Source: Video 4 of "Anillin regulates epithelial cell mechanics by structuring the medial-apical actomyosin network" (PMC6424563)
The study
The authors lower or raise the level of anillin, a protein that binds F-actin, myosin II and active RhoA, in the animal cap epithelium of living gastrula-stage Xenopus laevis embryos, and test what this does to the mechanics of cells and tissue.

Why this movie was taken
It is part of the laser-cutting experiments on the medial-apical F-actin, the actin across the apical surface of a cell, away from its junctions. A two-photon laser cuts a line (region 1 × 15 µm) at time 0. Three embryos are shown side by side, as labelled: control (left), anillin knockdown by morpholino (KD, middle) and anillin overexpression (OE, right). Grey is Lifeact-RFP, a probe for F-actin; E-cadherin-3xGFP was also expressed in these experiments but is not shown. Images are single confocal planes. The printed clock runs from -7.8 s to 53.0 s, with about 48 distinct frames. Scale bar 10 µm.

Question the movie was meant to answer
How do the cut cell and its neighbours change shape after the cut, if at all, and does this depend on the level of anillin?

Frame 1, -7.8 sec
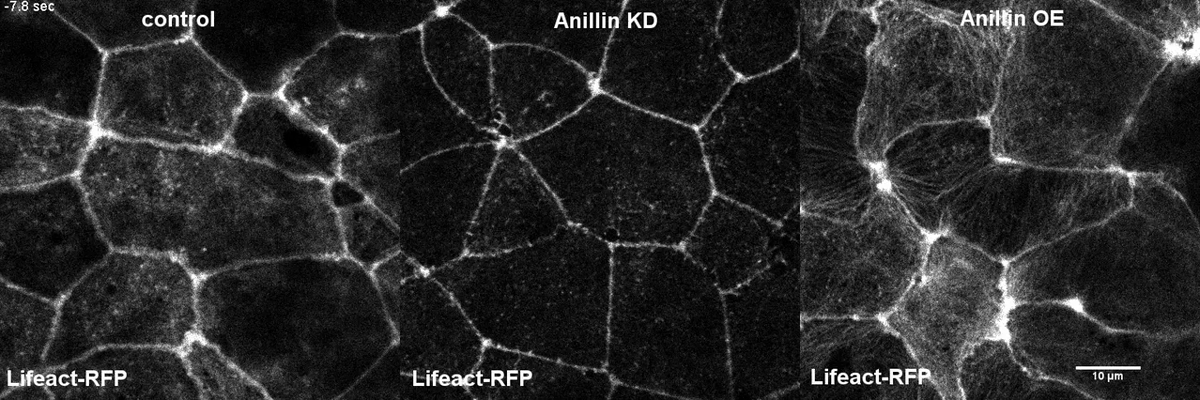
The animal cap epithelium of the gastrula is a sheet of polarised cells that carries tension through two linked actomyosin systems: a belt of F-actin and myosin II along each apical junction, anchored through E-cadherin, and a thinner medial-apical network spanning the cell surface between junctions. Active RhoA drives both, and anillin scaffolds RhoA, F-actin and myosin II together. The coming cut should sever part of the medial network; how far the cell and its neighbours then move will indicate how much tension that network held and how well it is coupled to the junctions.

Before the cut, all three sheets are intact, with Lifeact marking continuous cell borders and strong F-actin accumulation at many vertices. Control cells carry a diffuse, finely speckled medial signal. In the knockdown, medial F-actin is sparse and punctate although the borders persist, consistent with anillin supporting the medial network. In the overexpressing embryo, long filaments, probably bundles, cross the apical surfaces, and some fan out from bright vertices, as if the medial array were anchored there. Signal differs between neighbouring cells, perhaps through uneven probe expression or the single focal plane, so the organisation of F-actin is safer evidence than its brightness. Tension itself cannot be read yet.

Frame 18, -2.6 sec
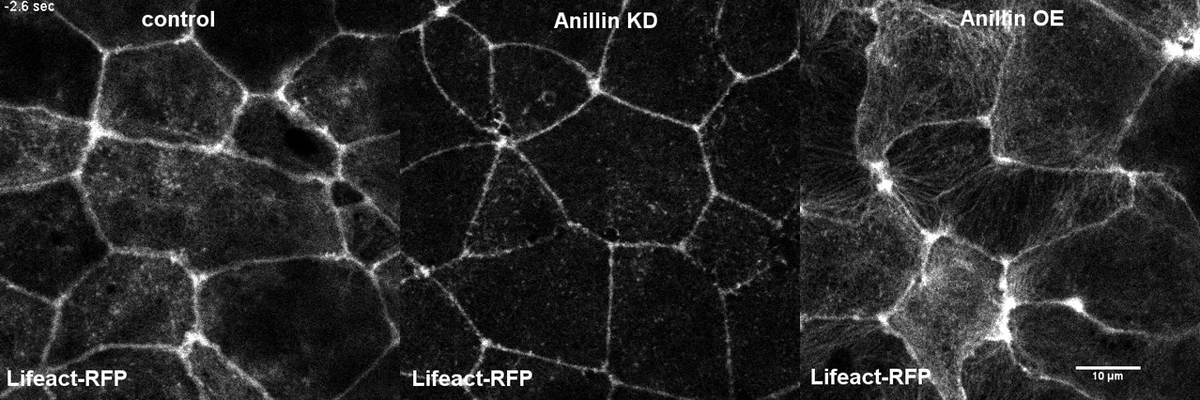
The three sheets stay mechanically at rest over these 5 s: junctions and vertices hold their positions in control, knockdown and overexpressing cells, with no visible change in cell shape. A still epithelium is not necessarily a slack one, because pull from the medial network and along the junctions can be balanced by equal pull from neighbouring cells. Only cutting part of the network will expose that balance, and this stillness means that a fast displacement after the cut could be attributed to it rather than to drift.

In the overexpressing cells, the same long F-actin arrays and fans at the vertices persist throughout, so they are not fluctuations lasting a second or two. The finer speckle in the control and most medial puncta in the knockdown also keep their places, without any resolvable flow or contractile pulse. Persistence over a few seconds is therefore not peculiar to excess anillin. What differs is the organisation into long arrays, which would fit anillin bundling filaments. None of this shows how quickly actin subunits turn over within them.

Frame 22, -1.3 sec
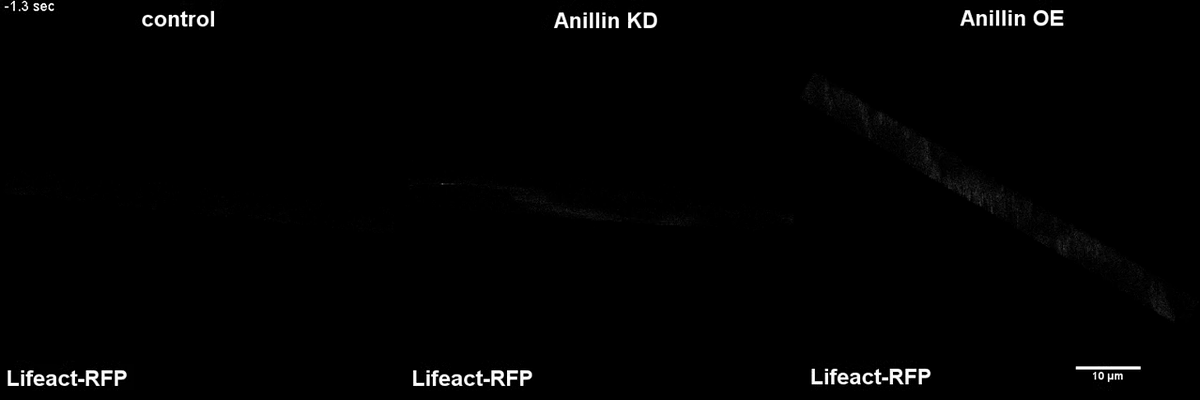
The medial-apical network is probably being cut during this interval, but the cells' response cannot be read yet. Lifeact disappears from nearly the whole field in all three embryos at once. Three separate tissues would not lose junctional and medial F-actin together in about 1 s, so this is almost certainly the microscope scanning only a narrow band during the laser exposure, not depolymerisation. The band is far longer than the 15 µm cut, so it does not outline the wound.

In the overexpressing cells, faint parallel streaks within the band run in the same direction as the medial F-actin array seen just before, so some of that array was still in place when scanned. Brighter streaks in the knockdown band could be F-actin or light from the laser exposure. If the network is under tension, elastic recoil should begin as soon as filaments are severed, so its earliest phase may go unrecorded here.

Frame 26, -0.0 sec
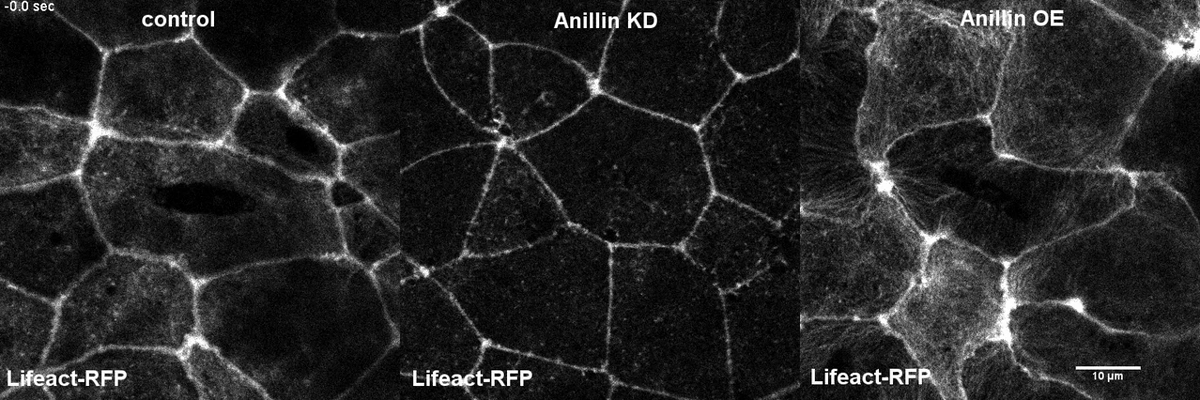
The laser has now opened the medial-apical network in the control cell, leaving a smooth, lens-shaped gap about 16 µm long and 5 µm across at its middle. The targeted strip was 1 µm wide, so the severed F-actin probably recoiled before this frame, although bleaching or wider laser damage could contribute. The cell's long borders support recoil: they already lie about 1 µm farther apart than before the cut, as if the medial network had been pulling them inward.

In the overexpressing cell the gap is about as long but only 2–3 µm across, ragged and oblique to the filament array. A long bundle that crossed this region is broken, while other filaments still fan from the vertex toward the gap, some of them bent as if locally slack. Its borders have moved by less than half a micrometre.

The knockdown cell shows no lens-shaped gap, yet the laser did affect it: its medial Lifeact dims by about a fifth while its neighbours hardly change, and a new bright spot with faint rings lies at the cut site, perhaps damaged material or clustered F-actin. A sparse or slack network is therefore likelier than a missed cut, but severing itself is not visible.

Lifeact's return at the junctions of all three embryos supports a scanning gap rather than depolymerisation.

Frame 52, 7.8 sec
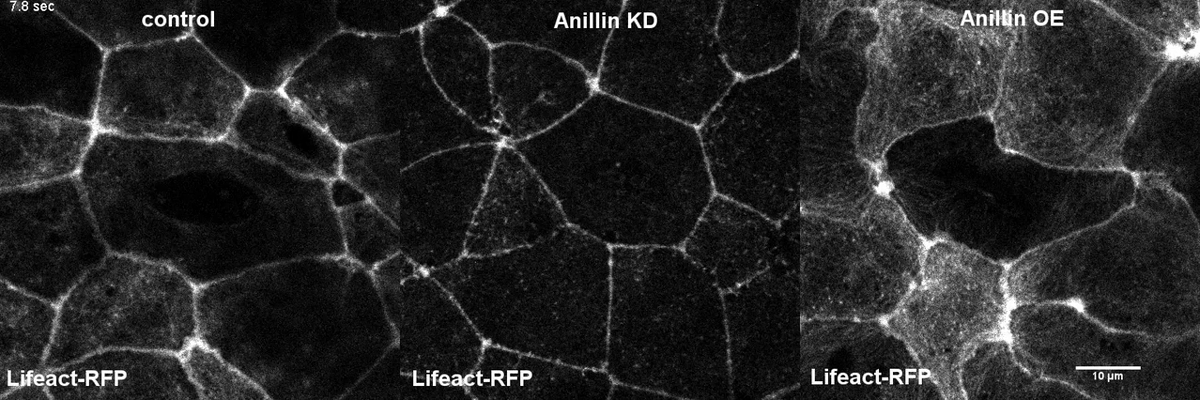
The control cell's medial network keeps relaxing after the cut: the gap widens from about 5 to 8 µm, while its length hardly grows. Most of this widening occurs in the first 5 s and then slows, as expected when tension is released against viscous drag and remaining elastic resistance. The cell's long borders move another 1.5 µm apart, making the apex about 12% larger than before the cut. This suggests that the medial network had been pulling those junctions inward.

The cut overexpressing cell has gained about as much area, roughly 11%, so excess anillin does not give a larger early response here. Its gap becomes hard to distinguish as medial Lifeact fades around it. Medial signal falls by about half in both of these cut cells, even away from the cut, while uncut neighbours lose far less or none, so general bleaching is an unlikely sole cause. F-actin loss, probe leaking through damaged membrane, or the apex leaving focus could explain it.

The knockdown borders also spread, by only about 0.7 µm, with a 4% gain in area. Its cut cell loses about a quarter of its medial signal, and the spot and rings at the cut site persist. The small recoil in a cell that the laser clearly affected is consistent with low medial tension or weak coupling to the junctions.

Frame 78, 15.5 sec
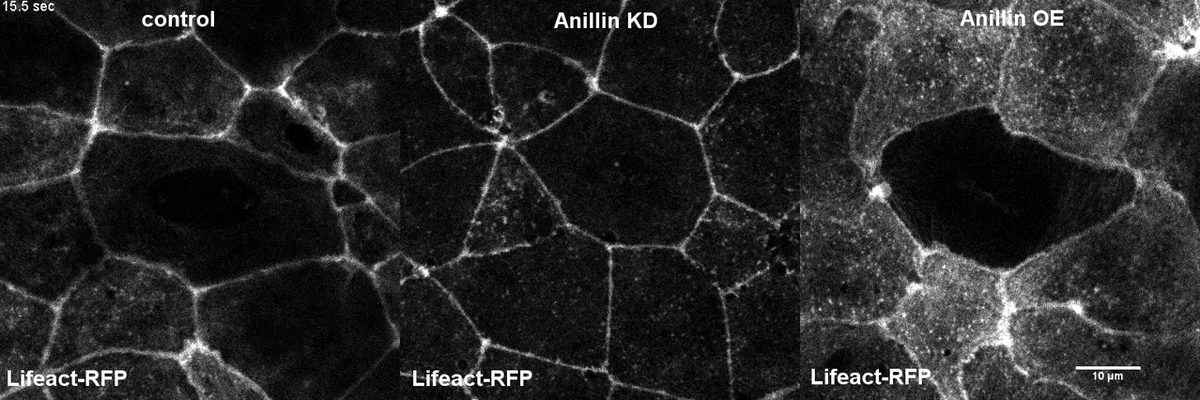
The neighbours of the overexpressing cell now assemble medial F-actin, as the cut cell's expansion speeds up. Medial Lifeact in these neighbours starts to rise mostly 8–10 s after the cut and is now about 1.3 to 1.8 times its earlier level, with bright puncta replacing distinct filaments. Over the same interval the cut cell grows from about 11% to 37% above its original area: its upper and lower borders separate by nearly 3 µm, the indented upper border straightens and the cell rounds. In gastrula epithelium, wounding one cell sends a calcium wave and a burst of apical F-actin through its neighbours (PMC10918254), and nucleotides in wound lysate make the epithelium contract (PMC12516192). Neighbours contracting actively is thus a likely addition to passive recoil, although this movie reports neither calcium nor myosin and a focus change could brighten puncta. Medial Lifeact fades further in the cut cell, with some filaments left at its right end; the junctional belt stays continuous.

The control cell has not settled: its borders move another 1–1.5 µm apart, for a 19% larger apex, while its nearest neighbours mostly dim.

The knockdown cell is only about 5% larger, yet its small triangular neighbour is 50% brighter while the surrounding junctions stay in focus. A wound signal probably reached neighbours despite low anillin, which also makes a failed cut unlikely.

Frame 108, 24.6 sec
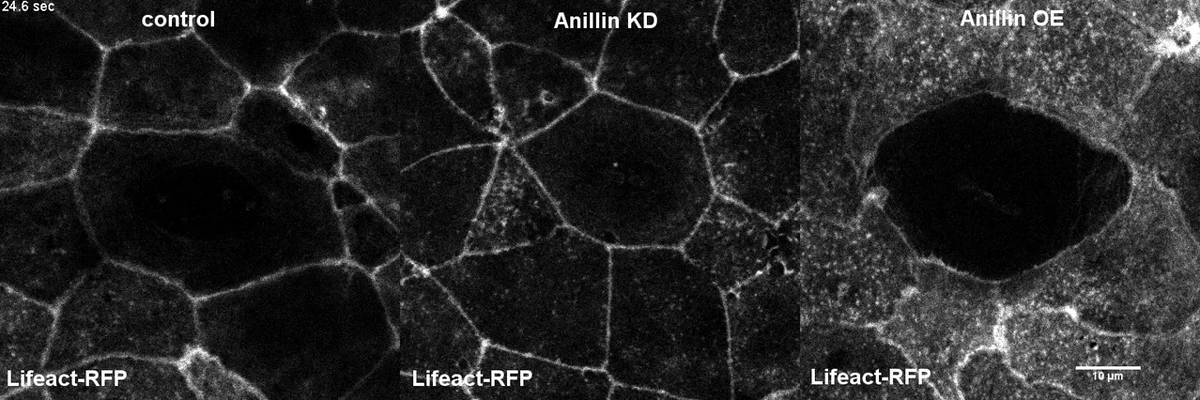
The neighbours of the cut overexpressing cell keep drawing its borders outward: it gains about 3–4.5 µm more in breadth with little change in length, its notched upper border smooths out, and its apex is now roughly 70% larger than before the cut. Medial Lifeact in most of these neighbours peaks around 20–23 s, up to about 2.5 times its starting level, so their contraction probably adds to the progressive yielding of the weakened array. The remaining filaments at the right end of the cut cell thin to a few strands. Below it, neighbouring apices are pushed back and the junction between them shortens. The neighbours' borders blur as focus shifts, but the unequal expansion argues against focus alone.

The junctional belt stays continuous, with short F-actin spikes on its inner side, perhaps remnants of the array's attachments.

The control cell broadens by another 1.5–2 µm, mostly at its lower border, to about 30% above its original area, and its gap softens.

The knockdown cell is still only about 6% larger, although several small neighbours now brighten by 20–70%. Its centre has dimmed to about a third of its pre-cut level while its margin has recovered. This graded darkening looks less like an opening gap than an apex curving out of the imaged plane, or a local loss of F-actin.

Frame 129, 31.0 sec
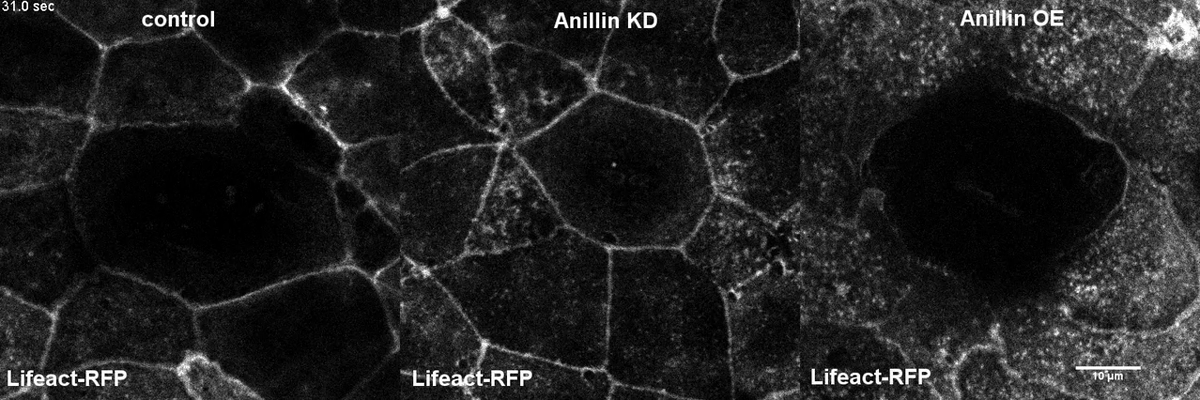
The cut overexpressing cell and the nearest edges of its neighbours are probably now moving out of the imaged plane. Lifeact fades first at the middle of the lower border, then along it and into adjoining neighbour apices, while the upper border blurs too. The right border stays sharp and puncta farther away stay bright, which argues against general bleaching. The apex may be bulging or sinking as its weakened medial array no longer balances the surrounding pull, but one plane cannot show which. Local F-actin loss remains possible. The dark area therefore overstates cell expansion, and continuity of the lower belt can no longer be judged.

The control cell broadens faster than before, by at least 2.5 µm, and its apex is now about 50% larger than before the cut. Its upper-right border and the small neighbour beyond it fade, so out-of-plane movement has begun here too. Large, slow yielding thus occurs at normal anillin levels.

The knockdown cell's borders shift by only about 0.4 µm, but medial F-actin keeps building up in its small neighbours, several of which reach about twice their starting Lifeact level while nearby junctions remain in focus. They may be contracting around a cell that has so far resisted. The spot and curved structures at the cut site stand out more as the centre darkens.

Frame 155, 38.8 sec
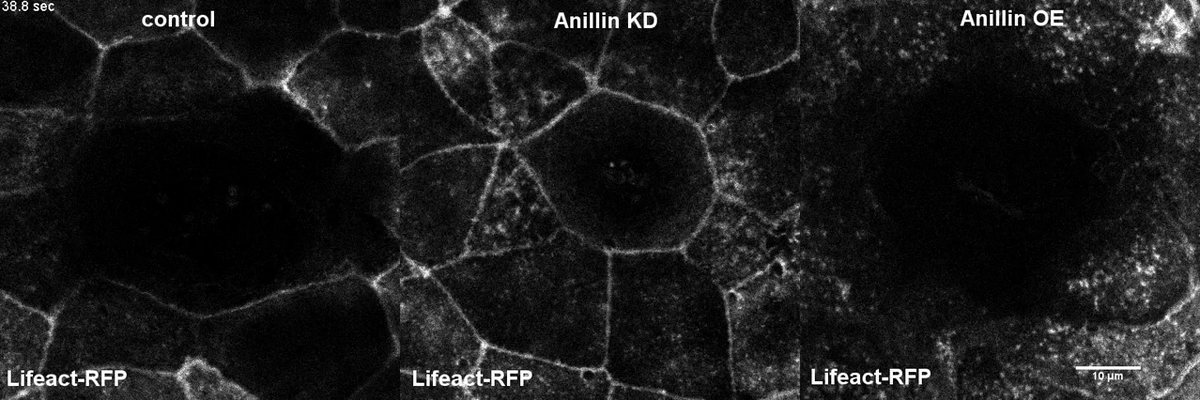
The cut overexpressing cell and its neighbours are probably still deforming out of the imaged plane, and the deformation is spreading outward through the tissue. Lifeact fades gradually from the last sharp border, on the right, and then from the adjoining neighbour apices, while puncta and a junction farther away stay visible. The right border thins without opening or recoiling, so this looks like loss of focus rather than rupture, though F-actin loss cannot be excluded. Cell width can no longer be measured.

The control cell does the same: its right border and the small adjoining neighbours disappear, its left border is almost gone, and its lower border moves outward by about 2 µm. Coupling through junctions could carry the disturbance to neighbours at normal anillin levels too.

The knockdown cell is beginning to yield. Its borders separate by nearly 1 µm, bringing its area to about 13% above the pre-cut value, and its lower-left border starts to fade. Small neighbours, especially on its right, now carry two to three times their starting medial Lifeact, so they may be pulling on it. Most other junctions stay in focus. The punctate structures at the cut site become clearer as the centre darkens; they could be reorganising F-actin or damaged material.

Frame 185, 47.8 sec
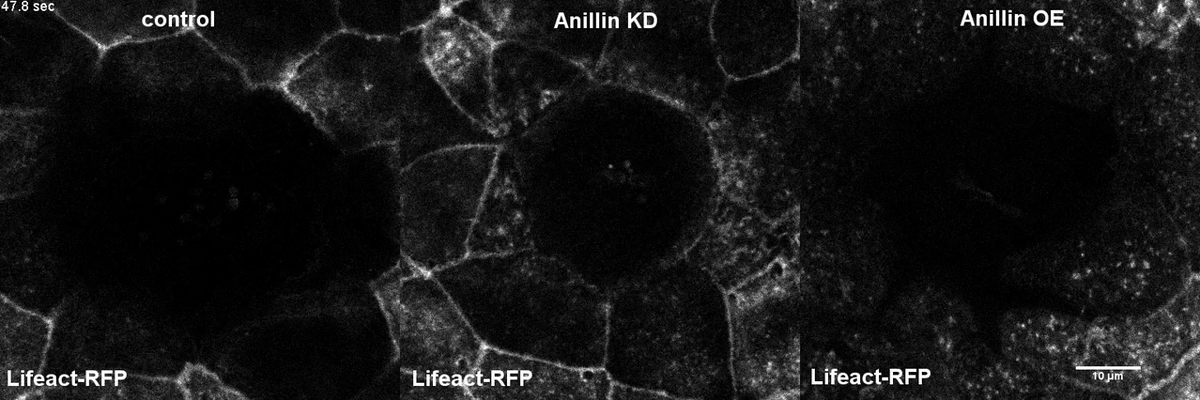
The knockdown cell now yields more quickly, after about 40 s of slow, slight broadening. Its lower-left border fades further, then its lower border and upper-left vertex, while its angular outline rounds and broadens by about 4 µm. Distant knockdown junctions stay sharp, so this is a local deformation, probably the apex and its attached neighbours leaving the imaged plane, although junctional F-actin loss is possible. The neighbours on its right still carry more than twice their starting medial Lifeact, so their contraction may be drawing the cut cell open late. Low medial tension would explain its small early recoil, but the cell is still mechanically coupled to its neighbours. A delayed effect of laser damage, such as swelling or cortical weakening, could contribute in all three.

In the control, Lifeact disappears along the lower border and adjoining apices, while vertices farther away hold position. The overexpressing neighbours lose bright puncta, and dark clefts separate their rounded edges. This could mean domed apices with their junctions out of plane, but bulging and sinking remain indistinguishable. Dark area is therefore not a measure of expansion.

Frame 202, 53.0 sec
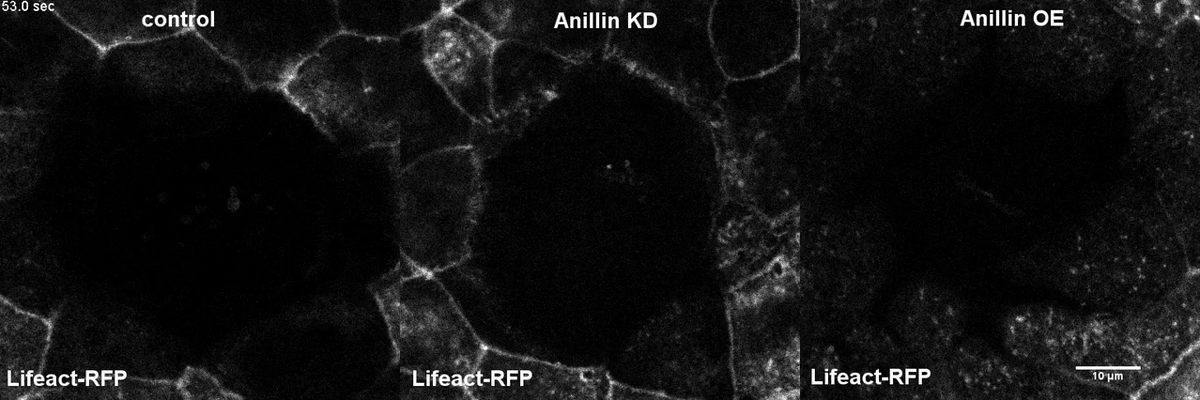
The knockdown tissue now deforms abruptly, and the change spreads from the cut cell into its neighbours. The dark area grows from about 25 × 27 to 37 × 45 µm in 5 s, fastest toward the left and lower neighbours. Those neighbours are not simply pushed aside: the small left neighbour vanishes from its inner edge while its far junction initially stays put, and the junction between the two lower neighbours shortens from its inner end until it is gone. Loss that sweeps along stationary junctions fits a sheet tilting out of the imaged plane, so its speed is not the speed of cell expansion. Rupture or junctional F-actin loss cannot be excluded.

Such wide spread argues against weak coupling in the knockdown. Low medial tension could still explain its small early recoil, and a sheet with sparse medial F-actin may yield late but suddenly, perhaps once its neighbours have contracted.

Control and overexpressing neighbours fade only slightly more. With one embryo each, anillin's effect shows best in the in-plane broadening before the sheets leave focus.

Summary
Gastrula epithelial cells balance the pull of medial-apical actomyosin against junctional belts and neighbouring cells; anillin links RhoA, F-actin and myosin II in both systems. Before the cut (-7.8 to -2.6 s), all three sheets held still. Medial Lifeact was speckled in control, sparse in the knockdown and arranged in long filaments fanning from vertices in the overexpressing embryo.

At 0 s, the control network had opened into a lens-shaped gap, 5 µm across, which widened to 8 µm mostly within 5 s while the apex broadened. The overexpressing cell opened a narrower, ragged gap, began slowly, then expanded faster from about 8–10 s as its neighbours' medial Lifeact rose. The knockdown showed no lens-shaped gap, but spots and rings at the cut site and medial dimming show that the laser affected it; it broadened only slightly until about 35–40 s, although some neighbours brightened two- to threefold.

Later, cut cells and adjoining neighbours went dark: from about 27 s with overexpression, 31–35 s in control and 40 s in the knockdown. The sheet probably bent out of the imaged plane, although F-actin loss or rupture remains possible.

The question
Partly. All three cut cells enlarge, and the knockdown least: by 7.8 s apical area has grown about 4% in the knockdown, 12% in control and 11% with overexpression. Overexpression therefore does not increase the early response. It pulls ahead later: growth is 5%, 19% and 37% at 15.5 s, and about 6%, 30% and 70% at 24.6 s, and neighbouring apices are pushed back. The weak knockdown response fits anillin promoting medial-apical tension that is transmitted to junctions. The late expansion with overexpression may also reflect neighbours contracting, so it is not a pure measure of stored tension. By 53.0 s all three tissues are disturbed well beyond the cut cell, so the knockdown delays the large response rather than abolishing it. Dark area then cannot measure cell shape. One embryo per condition and different starting geometries limit the conclusion.

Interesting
1. Neighbours gained medial Lifeact: up to about 2.5-fold in most overexpressing neighbours by 23–30 s, and up to nearly threefold in small knockdown neighbours by 39 s, while control neighbours mostly dimmed. In other gastrulae, wounding triggers calcium and apical F-actin waves (PMC10918254), so this is probably a wound response that low anillin does not abolish. Focus shift is the main alternative. Confidence: moderate. Fast z-stacks with calcium and active-RhoA reporters, plus mock exposures, would test this.

2. Expansion of the cut cell accelerated as neighbours brightened, from about 8–10 s with overexpression and after about 31 s in the knockdown. Neighbours may actively pull it open. The control cell also accelerated after about 25 s with little neighbour brightening, so this is only a correlation. Confidence: low. Blocking the P2Y2 nucleotide receptor, which drives wound-lysate contraction in Xenopus (PMC12516192), or ROCK before cutting would separate active pull from passive recoil.

3. A spot with rings in the knockdown from 0 s, a streak in the overexpressing cell from about 1 s and puncta in the control gap by 7.8 s remain visible at 53.0 s while surrounding Lifeact is lost. They could be wound-associated F-actin or damaged material, perhaps left in the imaged plane as the apex moves. Persistence is clear; identity is not. Imaging without Lifeact would test autofluorescence, and membrane-labelled z-stacks with an impermeant dye would reveal position and leakage.

